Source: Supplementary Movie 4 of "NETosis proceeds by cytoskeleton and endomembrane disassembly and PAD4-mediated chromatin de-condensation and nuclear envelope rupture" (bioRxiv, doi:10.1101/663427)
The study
The authors film human and mouse neutrophils and neutrophil-like cells stimulated to undergo NETosis, the release of DNA outside the cell, following organelles, cytoskeleton and DNA, and test the role of the enzyme PAD4.

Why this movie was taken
To follow the lamin meshwork at the nuclear surface alongside DNA in live differentiated human HL-60 (dHL-60) cells. Top row: cell expressing lamin A-mEmerald; bottom row: lamin B1-mEmerald. Columns: DIC; lamin alone (grey); merge of lamin (green) and SiR-DNA (red), overlap yellow. Spinning-disk confocal, 3 µm above the coverslip. "+Ionomycin" (4 µM) appears when the drug is added; it is already on in the top row's first frame. Clocks are in minutes relative to plasma membrane vesiculation and differ: top -8 to 150, bottom -8 to 71. Over 80 frames this suggests 2 min (top) and 1 min (bottom) steps; the caption gives the reverse. Cyan arrowheads are author annotations. Scale bars 5 µm.

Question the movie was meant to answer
Do lamin A and lamin B1 distributions change after ionomycin, and if so when, where, and how does this relate to the DNA?

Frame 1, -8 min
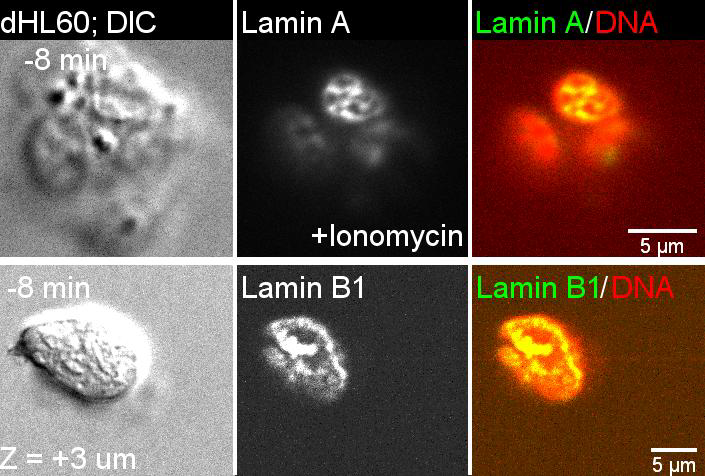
These neutrophil-like cells keep their DNA inside a folded, lobed nucleus. The envelope is lined by a lamina, a filament meshwork of A- and B-type lamins that supports the membrane and tethers chromatin. Mature neutrophils are known to carry little lamin A, which helps make the nucleus deformable, so the tagged lamin A here probably adds to a sparse native network. Ionomycin lets calcium flood in. In other work calcium activates PAD4, which citrullinates histones and loosens chromatin; for DNA to escape, the lamina must also give way. The experiment asks whether the two lamins disperse, break locally or stay put as that happens.

At 8 minutes before plasma membrane vesiculation, both nuclei still hold their DNA in compact bodies. The lamin A cell, already in ionomycin, has a spread, irregular outline and three DNA lobes. Lamin A forms a patchy network over the sharpest lobe; the other two look dimmer, at least partly because they lie out of focus. The lamin B1 cell, not yet marked as treated, is compact and elongated with a small tail-like tip. Its lamin B1 traces most of the nuclear rim and a bright inner patch, probably a fold of envelope between lobes. I see no clear rupture or DNA release in either cell.

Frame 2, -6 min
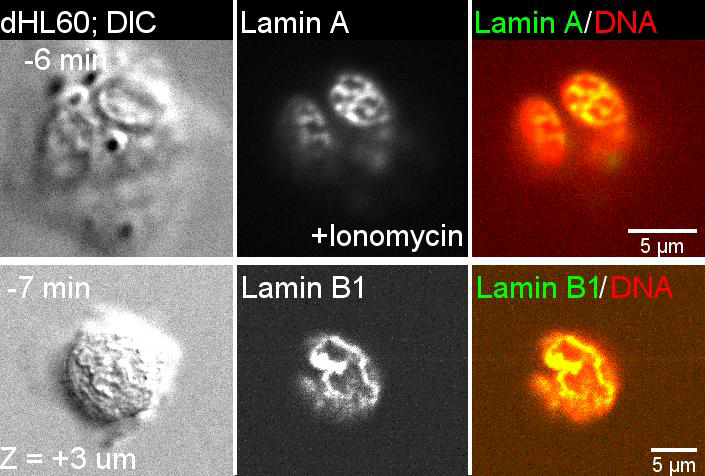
Neither nucleus is failing yet: both keep an organised lamina around their DNA while the cells shift shape. The lamin B1 cell, still not marked as treated, is remodelling itself as a motile neutrophil does. Within a minute it goes from elongated to round, its body shifts sideways, and its tail-like tip now lies on its lower side. Actin and myosin probably drive this. The nucleus moves with the cell, and its lamin B1 rim and bright inner fold persist, now joined by a clearer strand along the lobe. That fits a flexible envelope being turned and refolded, or presenting a different section, rather than new lamin assembly.

In the ionomycin-treated lamin A cell, two minutes on, a second lobe sharpens and shows the same patchy lamin A network, supporting the earlier idea that focus made it dim. DNA fills the gaps in that network yet stays within smooth lobes, so the gaps are not evidence of rupture.

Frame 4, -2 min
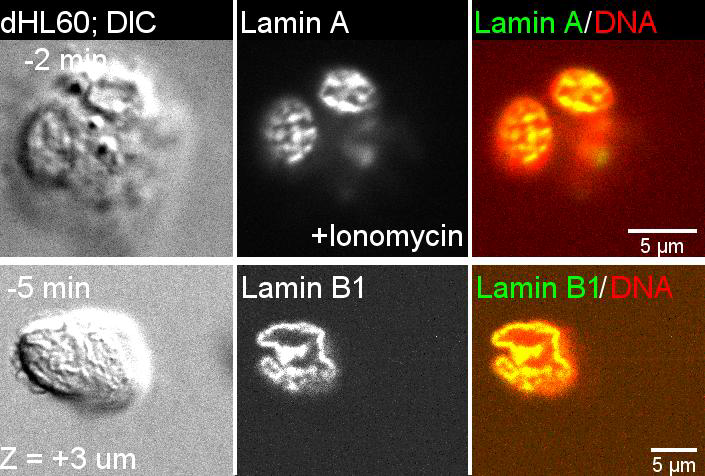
Neither lamina is visibly breaking down, even as the ionomycin-treated cell nears vesiculation. In that cell, the lobe that was sharpening now shows a lamin A mesh across most of its face, while the other sharp lobe looks smaller and the gap between them has widened. The lobes are probably shifting and tilting through the focal plane as the cell changes shape, so the fuller mesh need not mean lamin A assembly. DNA remains within smooth outlines, and the third lobe is still blurred.

The lamin B1 cell, still not marked as treated, carries its nucleus several micrometres sideways in two minutes while its outline becomes pointed, then elongated. Lamin B1 now draws a nearly closed contour around one lobe, with smaller loops beside it and the bright inner fold persisting. This supports flexible refolding or turning under cytoskeletal force. The DNA haze beyond one lamin line is probably an out-of-focus part of the nucleus rather than a leak.

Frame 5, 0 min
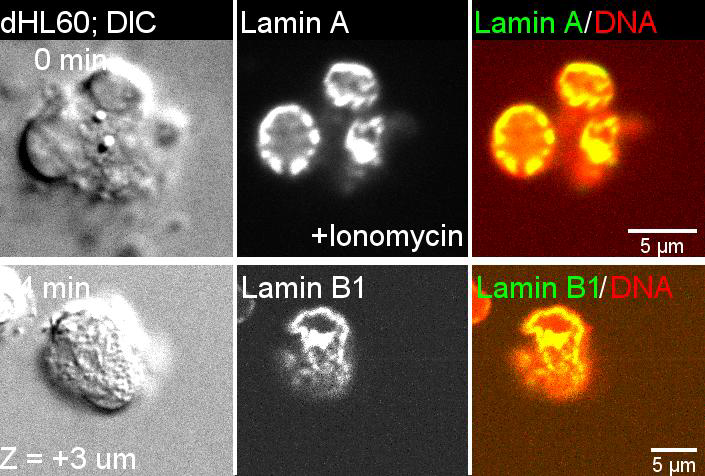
The ionomycin-treated cell reaches its vesiculation point with its nuclear lobes rounding up and lamin A still at their surface. Around the cell, DIC now shows small rounded bodies, consistent with vesicles shed from the plasma membrane; in other work, calcium overload loosens the cortex beneath the membrane and promotes such shedding. The largest lobe has become nearly circular, and its lamin A has gone from a mesh across the face to a beaded rim around a dimmer centre. The third lobe has also sharpened. Most likely the lobes rose as the cell pulled itself up, so the plane now cuts through them instead of grazing their surface: the lamin A signal in the plane jumps by nearly half in two minutes, whereas the largest lobe keeps a radius of about 2.7 µm. The rim gaps would then be the mesh holes seen edge-on, although early lamin A clustering is possible. DNA still fills the lobes without clear escape.

The lamin B1 cell, at -4 min and not yet marked as treated, becomes rounder. One lobe keeps its sharp contour and bright fold while the rest of the nucleus blurs, probably by tilting out of focus.

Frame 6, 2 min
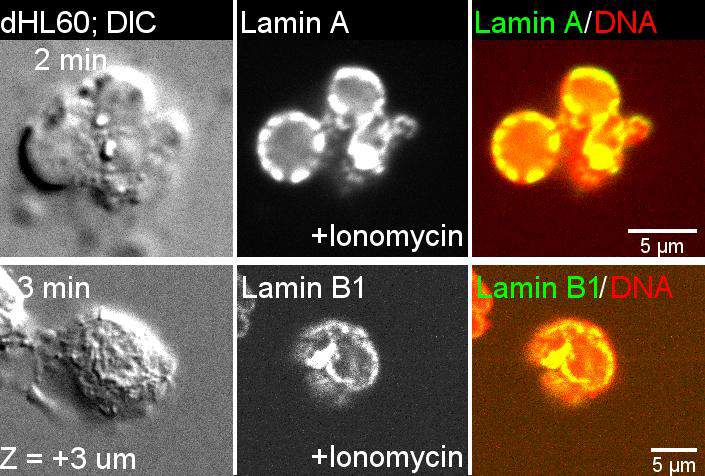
The treated nucleus keeps rounding its lobes after vesiculation begins, without visibly losing its lamina. The upper lobe now follows the largest one, its patchy lamin A becoming a rim around a dimmer interior with a thick cap on one side. The lobe probably rounds and rises further into the plane, since the lamin A signal there climbs by another fifth while the largest lobe keeps its size; some swelling of the upper lobe, perhaps as chromatin loosens and water enters, remains possible. DNA still fills both lobes evenly, and gaps in their lamin A rims show no DNA spilling through. The third lobe stays folded, and a small lamin A-lined bud containing DNA sharpens beside it where there was only haze, so the nucleus has more parts than the three lobes I counted. In DIC the cell's granular centre looks smoother, perhaps as its organelles disperse.

The lamin B1 cell, now marked as treated at -3 min, moves away from its neighbour with ragged strands between them, perhaps retraction fibres. Its lamin B1 outlines a rounder lobe and keeps the bright fold, so I see no immediate lamina response to calcium.

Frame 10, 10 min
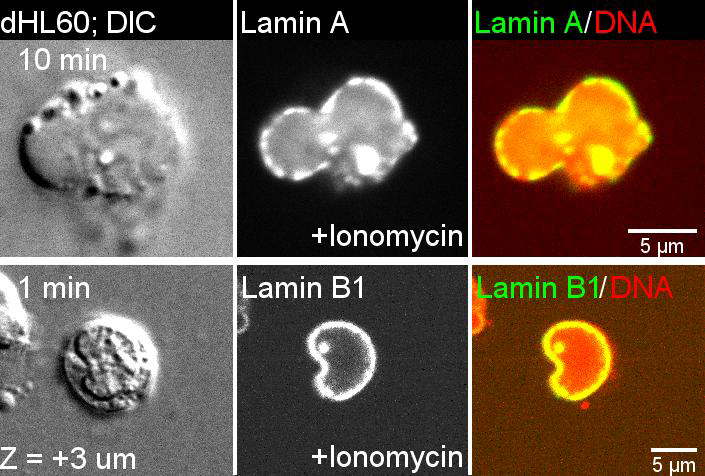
Both treated nuclei are now unfolding, and they do so without their sections growing. In the lamin A cell, the upper lobe enlarges stepwise from 4 to 10 min, opens broadly toward its neighbours and absorbs the small bud into one smoother contour, while the largest lobe keeps its radius and the whole section stays near 65 µm². That fits lobes fusing their outlines better than the nucleus swelling. Lamin A's rim thins into short segments while its signal inside the largest lobe rises by roughly a fifth. Some lamin A is probably leaving the meshwork for the nucleoplasm, although envelope above or below focus could add to that haze. A bright lamin A knot persists in the folded lobe, and DNA still fills the nucleus without visible escape. Vesicles now line the cell edge.

The lamin B1 cell reaches its own vesiculation point, with small bodies scattered around it in DIC, and changes faster: between -2 and 0 min it rounds up, and its nucleus loses its internal folds to become a smooth kidney shape. Its section shrinks as it does so. Lamin B1 forms a nearly continuous rim, the fold reduced to a spot by the notch, so it looks smoothed out rather than dispersed. A DNA-dye speck just outside lacks lamin B1; with the rim intact, it is probably dye-stained debris or a vesicle, not released chromatin.

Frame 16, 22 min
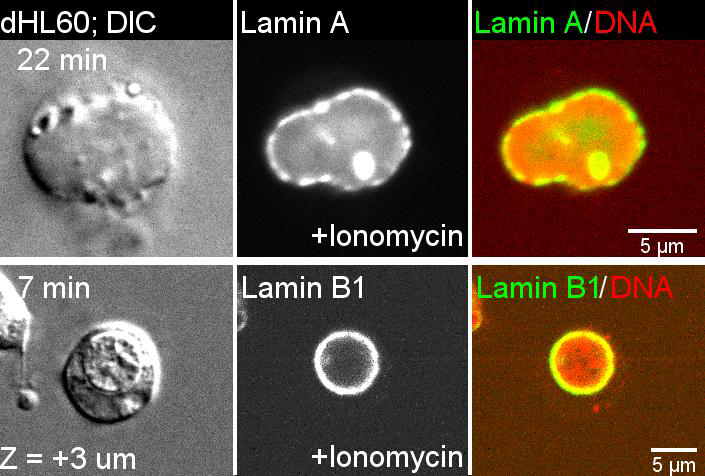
Both nuclei lose their remaining lobes and become simpler in shape, while their lamina still encloses the DNA. The lamin B1 nucleus gradually fills in its notch and is a near-perfect circle by 7 min. Its lamin B1 rim stays continuous and the fold spot fades, as expected if the last infolding opens out. In DIC the nucleus is now a distinct round body, with granular cytoplasm to one side.

Both nuclear sections shrink as they round, from about 64 to 56 µm² in the lamin A cell and from 56 to 42 µm² in the lamin B1 cell. The nuclei are probably rounding as cytoskeletal force relaxes, perhaps gaining height as they lose width. In other work, actin disassembly precedes the other events of NETosis (PMC7502743) and cells grow taller as they round up (PMC6138659).

The lamin A nucleus merges its folded lobe into one broad two-lobed contour. Lamin A keeps its segmented rim, and its knot compacts into a smooth oval body. From about 14 min DNA thins inside the large lobe, later in its neighbour, while staying dense along the rim; in the lamin B1 nucleus it turns mottled. Chromatin is probably loosening or redistributing, since I see no escape and bleaching would dim centre and rim alike.

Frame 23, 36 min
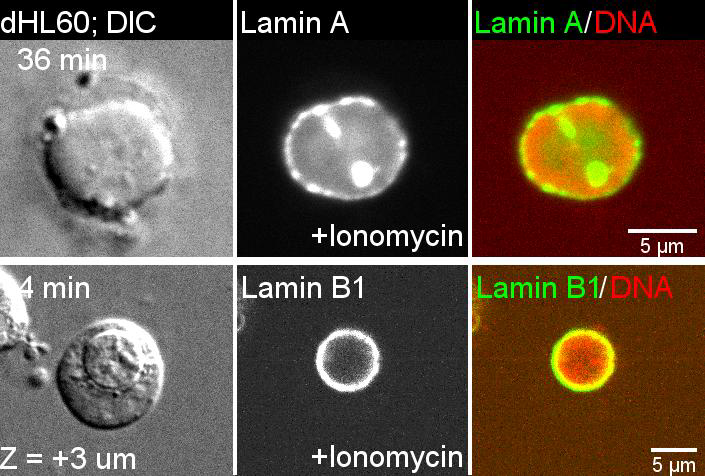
The treated lamin A nucleus finishes merging its two lobes, rounding up with its DNA still inside. Its waist disappears first on the lower side, leaving only a shallow upper notch by 36 min, and the section shortens from about 10 to 9 µm, again favouring relaxation or unfolding over swelling. A lamin A rod at that notch sharpens and joins the rim, probably a remaining infold of envelope coming into the plane. Rim segments thin along the lower right while the interior stays bright with lamin A, consistent with partial meshwork loss. DNA grows weaker relative to lamin A across the centre but shows no outward stream. In DIC the smooth round body nearly matches the nucleus, with a faint outer contour that may be plasma membrane.

The lamin B1 nucleus stays a closed, 7 µm circle through 14 min, while its cell widens by roughly a tenth and its cytoplasm looks less coarse, perhaps from water entry. The DNA-dye speck outside disappears without any change in the rim, supporting debris.

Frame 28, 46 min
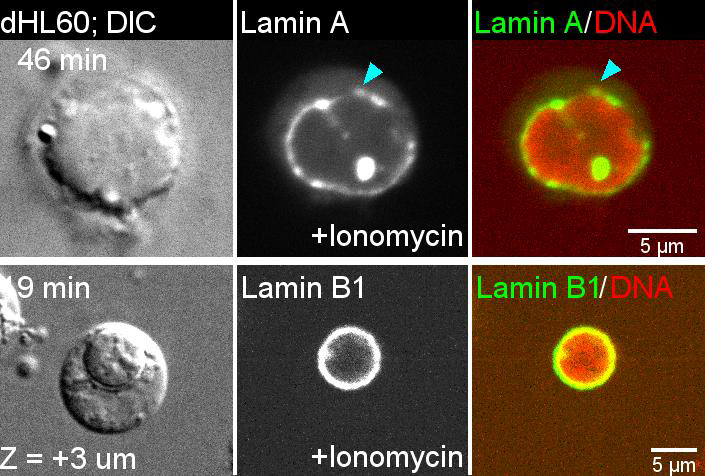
The lamin A nucleus has lost its barrier. Between 42 and 44 min lamin A drops by about half inside, and a haze of it fills the cytoplasm out to a smooth outer edge, probably the plasma membrane, which still confines it. A loss this sudden fits soluble lamin A escaping through a ruptured envelope, and supports nucleoplasmic lamin A over out-of-focus membrane as the source of the earlier interior signal.

The upper right rim had already faded to a thin line with a blurred patch. By 46 min a second gap opens by the old notch, its free edge angled outward (arrowhead), so the meshwork is opening locally. The compact lamin A body stays put, while the infold dims. DNA presses toward the gap without streaming out, and the nucleus widens from about 8.2 to 9.1 µm. The DNA does not move with the escaping lamin A: across the same two minutes it keeps its pattern, dense along the rim and about 40% weaker in the centre. Its earlier central thinning was therefore a real chromatin change that came before the barrier failed.

The lamin B1 rim stays closed through 19 min, gaining only a small inward spot, perhaps an infold. Inside it, the mottled DNA is evening out and the nucleus looks smoother in DIC, so chromatin here is also reorganising behind an intact lamina.

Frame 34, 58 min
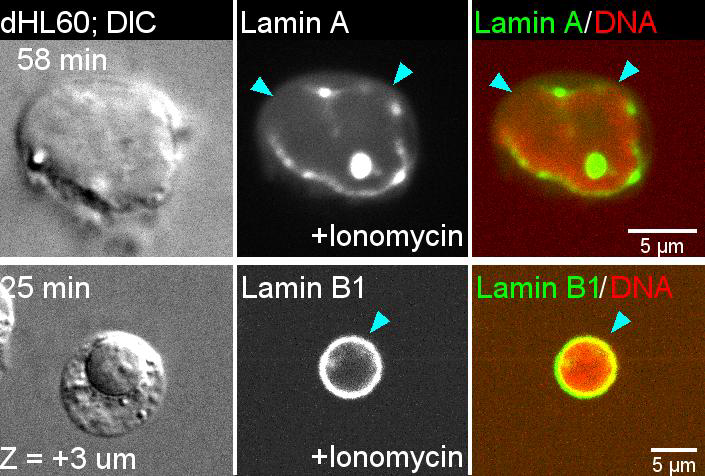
The lamin A cell now releases its chromatin into the cytoplasm, with the plasma membrane apparently still holding it. By 48 min a second site weakens, on the side of the old notch away from the first gap (new arrowhead). The rim there fades by 50 min, and by 52 min DNA has pushed through to the cell edge. The DNA area widens from about 9 to 11 µm and dims, as expected when loosened chromatin spreads, and the cell bulges on that side.

Lamin A does not dissolve all at once. A beaded arc persists along the lower side, its free end splayed outward, while a bright knot and the compact body remain. Local meshwork failure followed by chromatin expansion probably explains this; PAD4-driven loosening may supply the push, but nothing here reports it.

The lamin B1 cell probably loses cytosol while its nucleus is still sealed. Between 19 and 21 min the DIC shading at its edge drops by about a third and the cytoplasm suddenly looks pitted with granules, as when a leaking plasma membrane lowers the refractive index; no dye tests this here. The lamin B1 rim stays closed through 25 min, at most slightly thinner at its new arrowhead, so that leak comes before any lamina opening.

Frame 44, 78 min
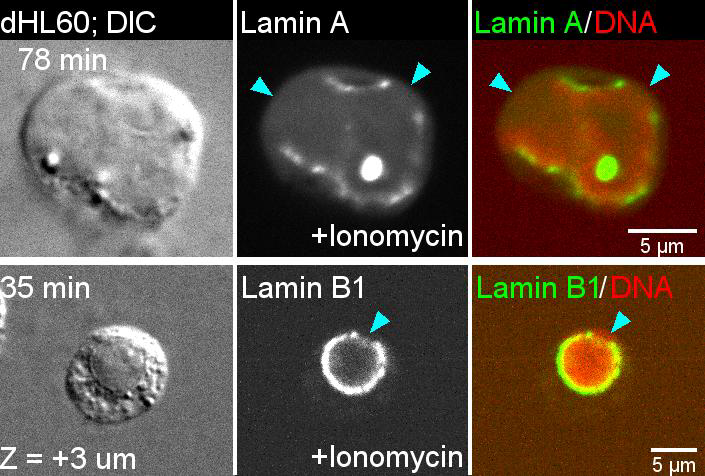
The lamin B1 nucleus now ruptures locally, the event the lamin A nucleus had already undergone. Between 25 and 27 min lamin B1 disappears from one short stretch of rim at the arrowhead, nearly 2 µm long, and DNA bulges through it. The rest of the rim holds and the nucleus stays about 7 µm wide, so failure begins at one site rather than by general dispersal; in PMA-treated neutrophils, too, lamin B1 opens on one or a few sides (PMC6138659). Over the next 8 min the DNA remains a small bulge, while the rim turns thinner and beaded, probably from further meshwork loss, though bleaching could contribute to the dimming. From about 31 min a very faint lamin B1 haze appears in the cytoplasm, which had been at background level, so some lamin B1 is probably leaving the rim. In DIC the nuclear border softens.

In the lamin A cell, the lamina keeps fragmenting around chromatin that is already free in the cytoplasm. The knot between the two openings extends into a sagging strip with little DNA beyond it, probably a remnant of rim turning into the plane. The lower arc breaks into dimmer segments. DNA becomes slightly fainter but not more uniform: it stays densest along the lower arc and weakest in the part of the cell it invaded last. It remains inside the cell edge, so the plasma membrane still appears to confine it, even as the cell's section grows by about a tenth.

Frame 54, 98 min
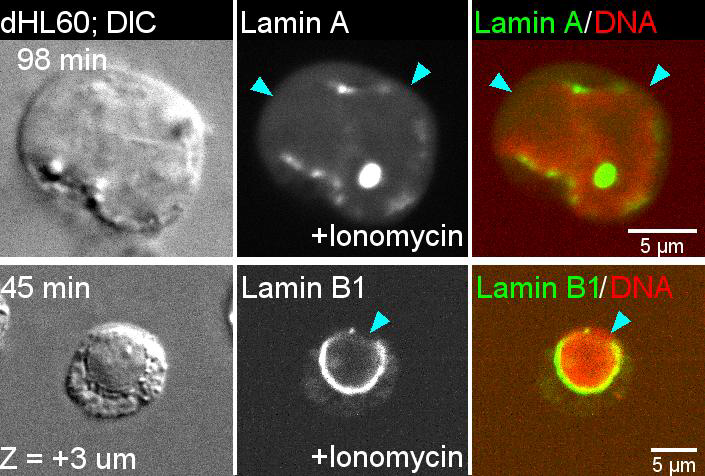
The lamin B1 nucleus widens its local rupture and goes on losing lamin B1 elsewhere. The gap first spreads along its original stretch. By 43 min the rim on the other side of a bright bead has thinned too, leaving the bead almost isolated above a broad, faint cap. The opposite rim still forms a thick arc, so failure spreads from one site. The lamin B1 haze in the cytoplasm strengthens steadily and turns patchy. Because lamin B1 is normally lipid-anchored, it is probably carried on membrane, such as pieces of envelope or vesicles; in sibling recordings of ionomycin-treated neutrophil-like cells the ER has already broken into vesicles by this stage, which makes spread through a continuous ER unlikely. Autofluorescence is possible, but a haze that starts only after rupture fits redistribution better and makes bleaching a less complete explanation for the thinning. DNA pushes through the gap only slightly.

In the lamin A cell, more meshwork comes apart: the sagging strip shrinks to a bright knot with a faint tail, and the lower and side segments dim. The compact body persists. The cell rounds and widens slightly. DNA stays inside its edge but thins by about a quarter in the part of the cell it last invaded, while staying as dense as before along the lower arc.

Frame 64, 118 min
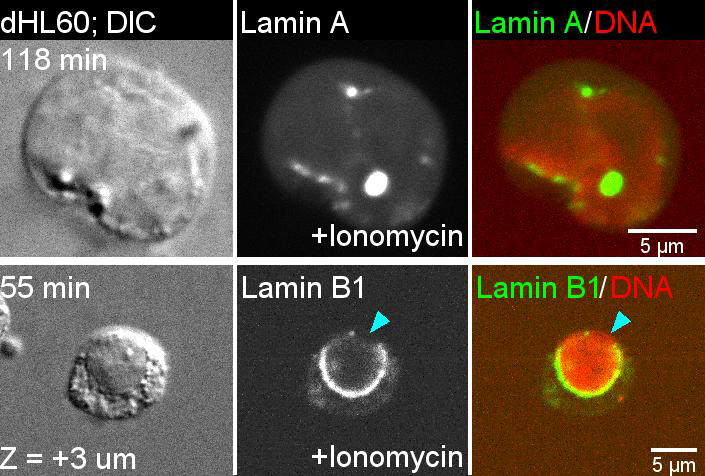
Both nuclei now lose lamina slowly and piecemeal, with no new rupture. In the lamin A cell, the upper knot's longer streak fades by about 108 min, leaving a compact spot with a short wisp, and the side segments shrink to a few dots. The beaded lower arc and compact body persist. DNA still ends sharply along that arc and stays dense there, while in the upper half of the cell it thins by about a third. Bleaching alone would dim both alike, so the remnant may tether or contain chromatin there while the freer chromatin dilutes or leaves the plane. Along the upper margin, lamin A haze extends beyond most of the DNA, probably because soluble lamin A spreads more freely than long, entangled chromatin. That haze has not drained away, so the plasma membrane still appears to retain protein as well as DNA, even as the cell's section grows by a few percent, perhaps from water entry.

The lamin B1 rim is now an open cup. The cap beside the gap stays faint, about a third as bright as the remaining arc, while the cytoplasmic patches become clearer, which supports redistribution. Yet DNA stays compact and round, bulging only slightly, so losing lamin B1 locally is not enough to disperse it.

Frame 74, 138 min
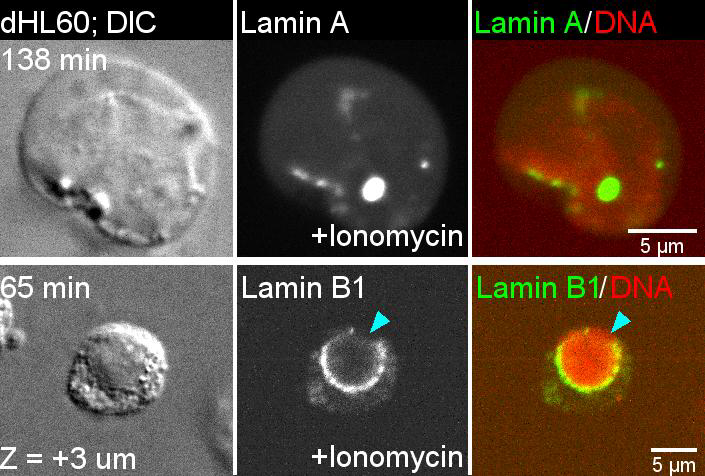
Neither nucleus fails at a new site; the remaining lamina mostly shifts and weakens. In the lamin A cell, the upper knot dims and softens from about 128 min into a broad, forked patch, while one dot near the opposite side of the cell sharpens. Opposite changes in two remnants fit pieces of meshwork drifting or tilting through the plane better than uniform dissolution, so some earlier fading may also have been focus, though the knot could be loosening. The lower arc and compact body persist, suggesting stable assemblies that exchange little with soluble lamin A. DNA keeps thinning in the upper half of the cell more than along that arc, so the chromatin is becoming less evenly spread rather than filling the cell. DNA and lamin A haze still end at the cell edge, so the plasma membrane apparently still holds.

The lamin B1 cup thins and dims along its base, through bleaching or further loss. The faint cap still reaches toward the bead beside the gap at much the same strength, so loss has not spread further on that side. The gap at the arrowhead stays open, yet DNA remains compact and round, so chromatin expansion still lags lamina opening here.

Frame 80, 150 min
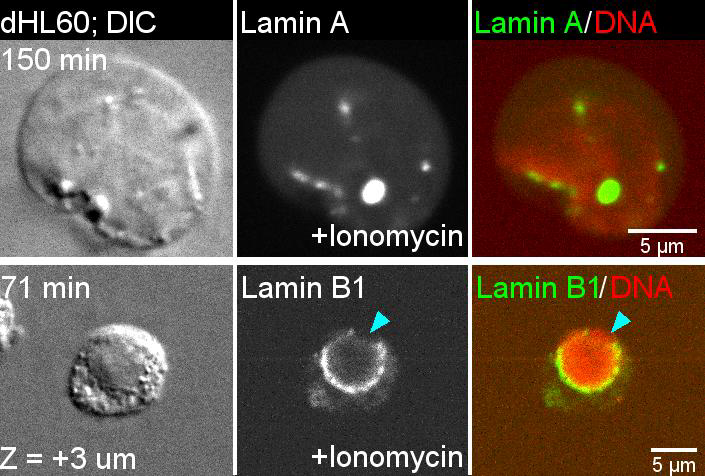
Both cells end the movie with their lamina open but their DNA still inside the cell, so neither completes extracellular DNA release here. In the lamin A cell, the broad forked patch narrows from about 144 min and is a compact spot by 150 min. That reversal argues against the loosening I suggested, and fits a remnant turning or drifting through focus, or recondensing. The lower arc and compact body stay put, and the haze of lamin A still ends at a smooth cell edge.

The lamin B1 cup keeps its gap at the arrowhead, with patches of lamin B1 in the cytoplasm and DNA still round.

Together, the cells suggest that both laminas first hold while the nucleus rounds, then fail locally, at about 42–46 min for lamin A and 27 min for lamin B1. DNA pushes through afterwards, spreading widely only in the lamin A cell. With one cell each, that difference cannot be assigned to the lamin type.

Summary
Lamins line the nuclear envelope and help confine chromatin. In these two dHL-60 cells given ionomycin, the lamina outlasts a large change in nuclear shape, then opens locally. The lamin B1 nucleus loses its folds between -2 and 0 min and is round by 7 min. The lamin A nucleus merges its lobes more slowly, becoming one body by about 36 min. Both sections shrink as they round (about 65 to 47 µm² by 42 min for lamin A; 56 to 42 µm² from 1 to 7 min for lamin B1), so released cytoskeletal force or unfolding explains this better than swelling. Chromatin changes behind the intact lamina: DNA thins in the centre of the lamin A nucleus from about 14 min, and in the lamin B1 nucleus it turns mottled, then even.

Between 42 and 44 min, lamin A halves abruptly inside the nucleus and fills the cytoplasm. Rim gaps open by 46–50 min, and DNA reaches the cell edge by 52 min. The lamin B1 cell probably leaks cytosol at 19–21 min, when its DIC edge contrast falls. Its rim then fails at one site between 25 and 27 min and becomes an open cup, but its DNA only bulges. Calcium-driven chromatin loosening probably helps push DNA out. At the last frames (150 and 71 min), DNA apparently remains inside both plasma membranes.

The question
Yes, both distributions change, but late and locally at first. Lamin A goes from a patchy mesh (-8 min) to a segmented rim with interior signal (2–36 min), then a cytoplasmic haze and scattered remnants (98, 150 min). Lamin B1 keeps a closed rim (14 min), which opens at 25–27 min and later thins as a faint cytoplasmic haze builds from about 31 min (patches clear at 45, 71 min). Chromatin rearranges before the lamina opens and passes through the openings afterwards, spreading widely only in the lamin A cell, where it stays densest along the surviving arc. The movie answers where and when clearly for these two cells, but the question only partly: there is one cell per lamin, one focal plane, no untreated control, and possible bleaching. It cannot show what breaks the lamina.

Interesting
First, a lamin A knot compacts into a smooth oval body, about 1.7 µm long, that survives to 150 min while most of the rim disappears. It could be a stable aggregate, possibly favoured by overexpression, or collapsed envelope. Its persistence is clear; its nature is not. Photobleaching recovery, endogenous lamin A staining and electron microscopy would help.

Second, lamin A floods the cytoplasm several minutes before DNA reaches the cell edge. The barrier may fail to proteins before chromatin can move through. I am fairly confident of the order, but not that membrane rupture causes it. A nuclear-localised fluorescent protein and an inner nuclear membrane marker, imaged quickly in three dimensions, would test this.

Third, DNA stays compact for over 40 min after the lamin B1 rim opens. Other work finds that entropic chromatin swelling drives rupture and DNA spread (PMC6138659). Here the chromatin had already smoothed before rupture, yet it barely expanded, so it may have loosened too little, or unlabelled lamins or membrane may still hold it. I am moderately sure. Staining citrullinated histones and lamin A, with and without PAD4 inhibition, across many cells would separate these.

